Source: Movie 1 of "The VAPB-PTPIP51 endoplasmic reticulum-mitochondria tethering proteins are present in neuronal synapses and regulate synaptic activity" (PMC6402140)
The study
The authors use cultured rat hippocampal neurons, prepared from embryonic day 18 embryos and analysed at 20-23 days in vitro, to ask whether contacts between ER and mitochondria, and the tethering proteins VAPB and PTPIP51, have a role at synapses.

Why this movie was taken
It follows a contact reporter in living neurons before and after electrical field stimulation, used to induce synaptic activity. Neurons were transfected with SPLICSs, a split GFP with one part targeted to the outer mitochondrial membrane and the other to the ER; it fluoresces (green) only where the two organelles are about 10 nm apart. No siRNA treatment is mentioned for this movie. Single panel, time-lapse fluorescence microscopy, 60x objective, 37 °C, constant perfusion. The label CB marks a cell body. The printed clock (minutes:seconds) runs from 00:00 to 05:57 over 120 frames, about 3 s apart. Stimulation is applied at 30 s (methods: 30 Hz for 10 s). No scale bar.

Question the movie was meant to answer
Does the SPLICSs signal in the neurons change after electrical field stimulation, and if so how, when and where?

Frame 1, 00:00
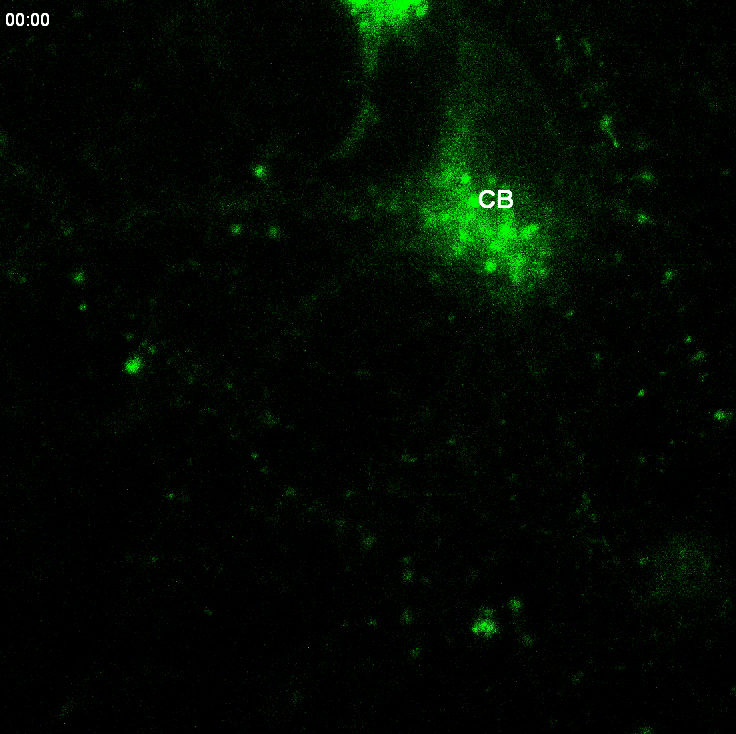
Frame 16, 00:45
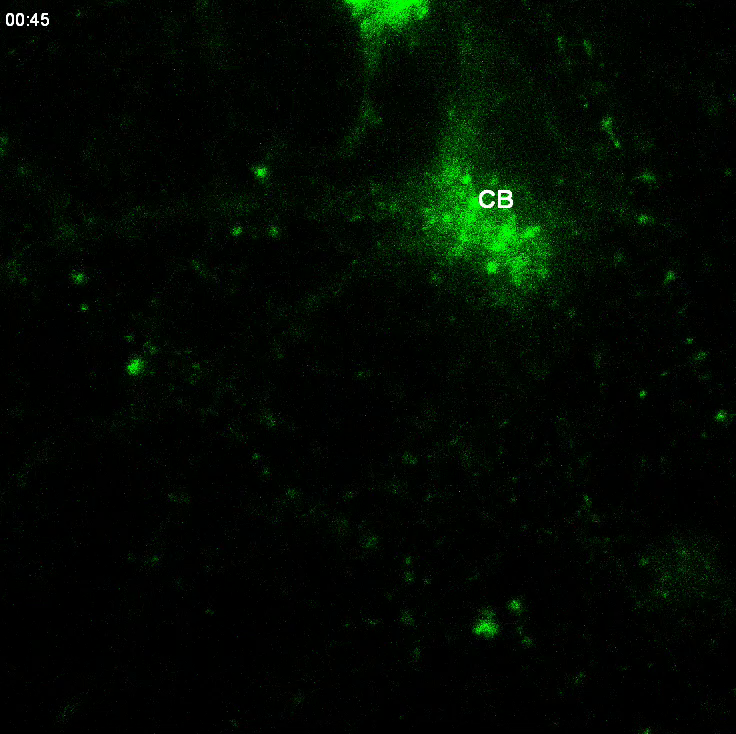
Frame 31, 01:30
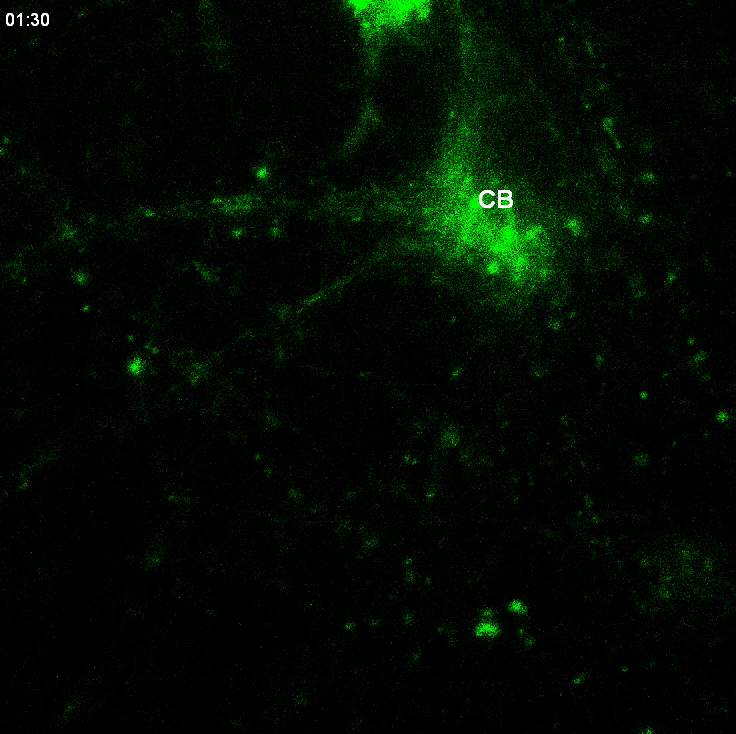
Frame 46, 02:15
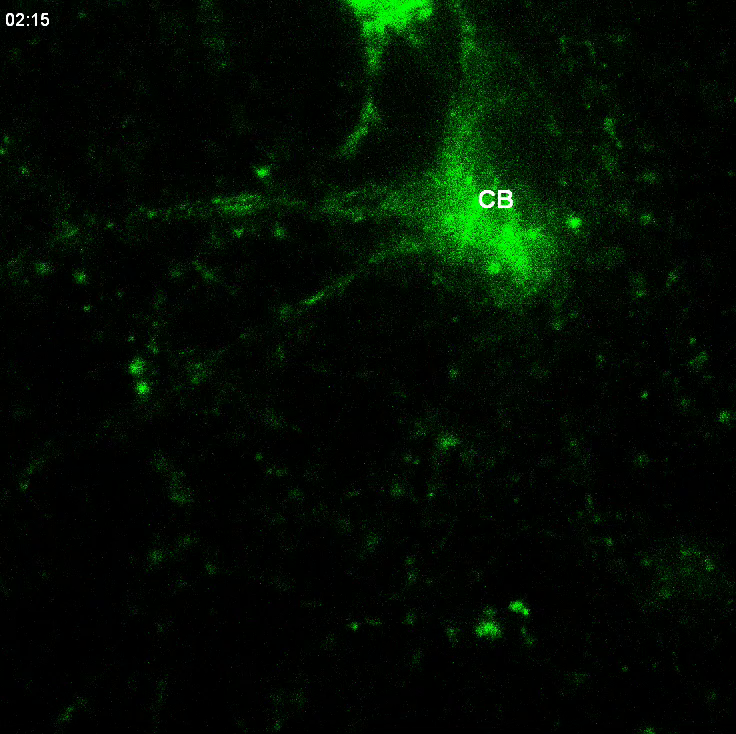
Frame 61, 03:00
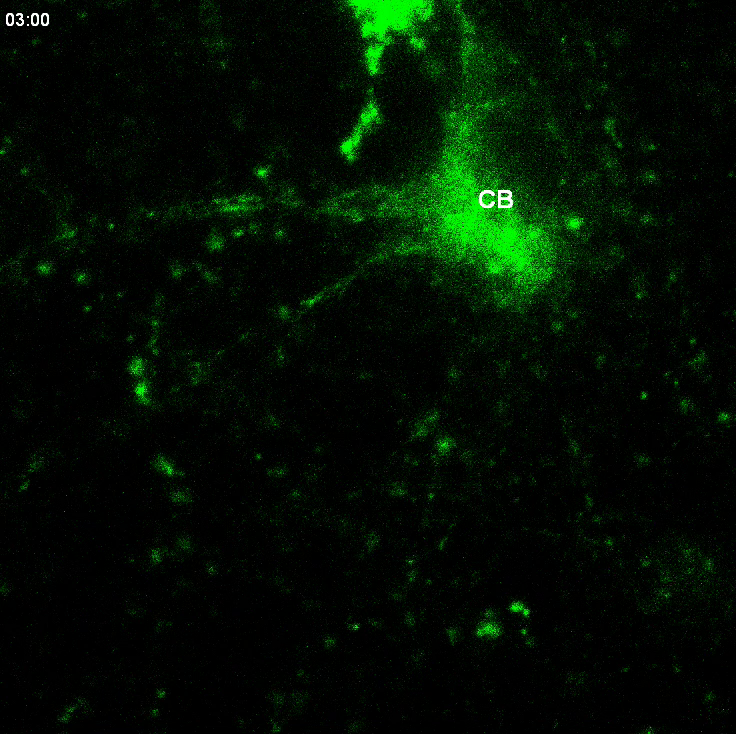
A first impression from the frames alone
Reporter signal rises sooner than new split-GFP assembly would readily explain. The frames show neurites barely visible at 00:30, fainter traces by 00:39 to 00:45, and clear streaks by 01:09 to 01:30. It is established that GFP1-10/strand-11 type split GFP must complement and form its chromophore before it fluoresces, usually over minutes or longer. The first few tens of seconds may therefore come from something faster: reporter already assembled and redistributing, a height or volume change that brings organelles into focus, a change in local pH, or a reporter pool with a ready chromophore. The notes treat reassembly as a delay, but it could instead change what the early signal means. Which of these applies is inference.

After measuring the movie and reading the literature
Contact reporter brightens faster than its chemistry
In one stimulated neuron, two thin branches brighten with a reporter of ER-mitochondria contact within tens of seconds, and parts then level off, which is faster than measured rates for newly joined reporter halves; what causes the early signal was not tested.

Untested first: no constitutive mitochondrial GFP, cell fill, z-stack, forced tethering or unstimulated movie exists, so the cause of the early signal cannot be decided. Everything below concerns one neuron and two neurites.

SPLICS is a green fluorescent protein cut in two, one part on mitochondria and one on the ER. When the halves meet they must join and then build the light-emitting group. Does the signal rise too soon for that?

The brightening is real: 4 of 4 outer and middle segments are clearly up by 69-90 s. At 39-45 s it is above noise in the 2 outer segments only; the 2 middle ones follow at 60-66 s. The upper-outer fitted onset (24 s, 20-29) precedes the stimulus mark, so no exact latency is claimed. Brightening occurs in place.

The better evidence is shape. Of 7 hand-picked stripes, 3 level off, 2 slow and 2 do not slow. In the 5 that level or slow, a simple assembly-and-maturation fit gives half-times of 10-45 s, and 10 minutes fits 4-12 times worse, even with fading included. The soma-near stripe is compatible with slower chemistry. The parent split GFP matures with a half-time near 38 minutes in vitro. So slow assembly is unlikely to dominate these 5 stripes (about 75%). Against this, the paper's 7-synapse graph rises gradually throughout, and in vitro rates may not hold in neurons.

Which alternative applies is inference. Greater visibility of already lit reporter through local shape change leads at about 33%. Stimulated hippocampal neurons show calcium-dependent mitochondrial swelling. But window light rises 1.2-2.5 fold in 5 of 5 windows, and blurring barely explains the early image, so plain defocus is insufficient. Stable puncta keep their width, yet 44 of 110 early puncta changed by over 20% and one body sharpened slightly, so focus change is not fully excluded. Real, fast contact formation remains open: proximity signals double by 60 s.

Brightening runs from outer neurite to soma, strongly in the upper (rho 0.94), weakly in the lower (0.55; half-rise 0.28, not significant), and not across the field. Movie 2 does not repeat this cleanly, since its green rises before stimulation.

The source paper pictures the rise (Fig. 2c) but the passages read do not discuss reporter kinetics. The original SPLICS paper already warned about reconstitution time. What is added is a measured example of that known limitation.

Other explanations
Exclusive shares with the 33% above; all judgement.
1. New contacts at ordinary rates, large immature pool, model too simple: 25%. For: soma-near stripe and Fig. 2d keep rising. Against: levelling in 3 of 7 stripes.
2. New contacts with much faster chemistry in cells: 17%. For: VAPB-PTPIP51 proximity signal about doubles by 60 s (36 v 34 neurons, Fig. 2e). That supports contacts, not reporter speed.
3. Chromophore-ready pool: 8%. Up to 150-fold faster in vitro, but made by pH 2 stripping; no evidence in cells.
4. Lit organelles moving along the neurite: 5%. Kymographs show fixed stripes; short or axial moves are open.
5. Whole-field refocus: 5%. Against: stable widths. For: 44 of 110 puncta changed over 20%, and late sharpness increase.
6. pH, autofluorescence, dark states: 7%, untested.
Evidence on the leading reading (local shape/height). For: profiles narrowed by 69-90 s in 3 of 5 fitted segments (14.9 to 13.8, 35.2 to 30.6, 25.9 to 22.7 px); streaks become defined. Against: one unchanged (12.7 to 12.6), one widened (6.9 to 12.4); summed light in 5 of 5 windows rose 1.2-2.5 fold, and blurring the late image by 1-2 px explains the early one barely better than no blur (R2 gain 0.02 or less). By 135-177 s best blur is 2-5 px, R2 gain up to about 0.05.

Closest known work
Nearest: PMC5988678 (opened, passages), the SPLICS paper: says transient contacts may be missed because full reconstitution takes time, and dissociation is slow. Same: kinetic caution. Left as new: numbers applied to a stimulation-evoked rise in a neuron.
PMC5871787 (opened): binding and maturation rates of the split GFP, purified protein.
PMC6342966 (opened): slow chromophore formation; pre-matured fragment up to 150-fold faster.
PMC7699637 (opened, passages): SPLICS in unstimulated hippocampal neurons, claimed high turnover; no maturation test found.
PMC7663704, PMC12713337, PMC5906596 (opened, passages): irreversible or uncertain reversibility, artificial contacts.
PMC6062868 (opened, passages): calcium-dependent mitochondrial swelling and ER stacks in stimulated hippocampal neurons; high K+, fixed tissue.
In 6 searches I found no paper applying reporter kinetics to stimulation-evoked SPLICS; that is a limited search of open papers.

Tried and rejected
Whole-field refocus or lateral drift as main cause: disfavoured, not excluded. Moving particles: no slanted tracks. Profile narrowing as proof of refocus: mixed (3 of 5 narrower, 1 same, 1 wider). Field-wide outside-in wave: rejected, 850 blocks, rho -0.04 with distance from soma. Movie 2 as clean replication: rejected, green rises before stimulation. Exact latency from stimulus: rejected, hinge intervals overlap or precede 30 s.

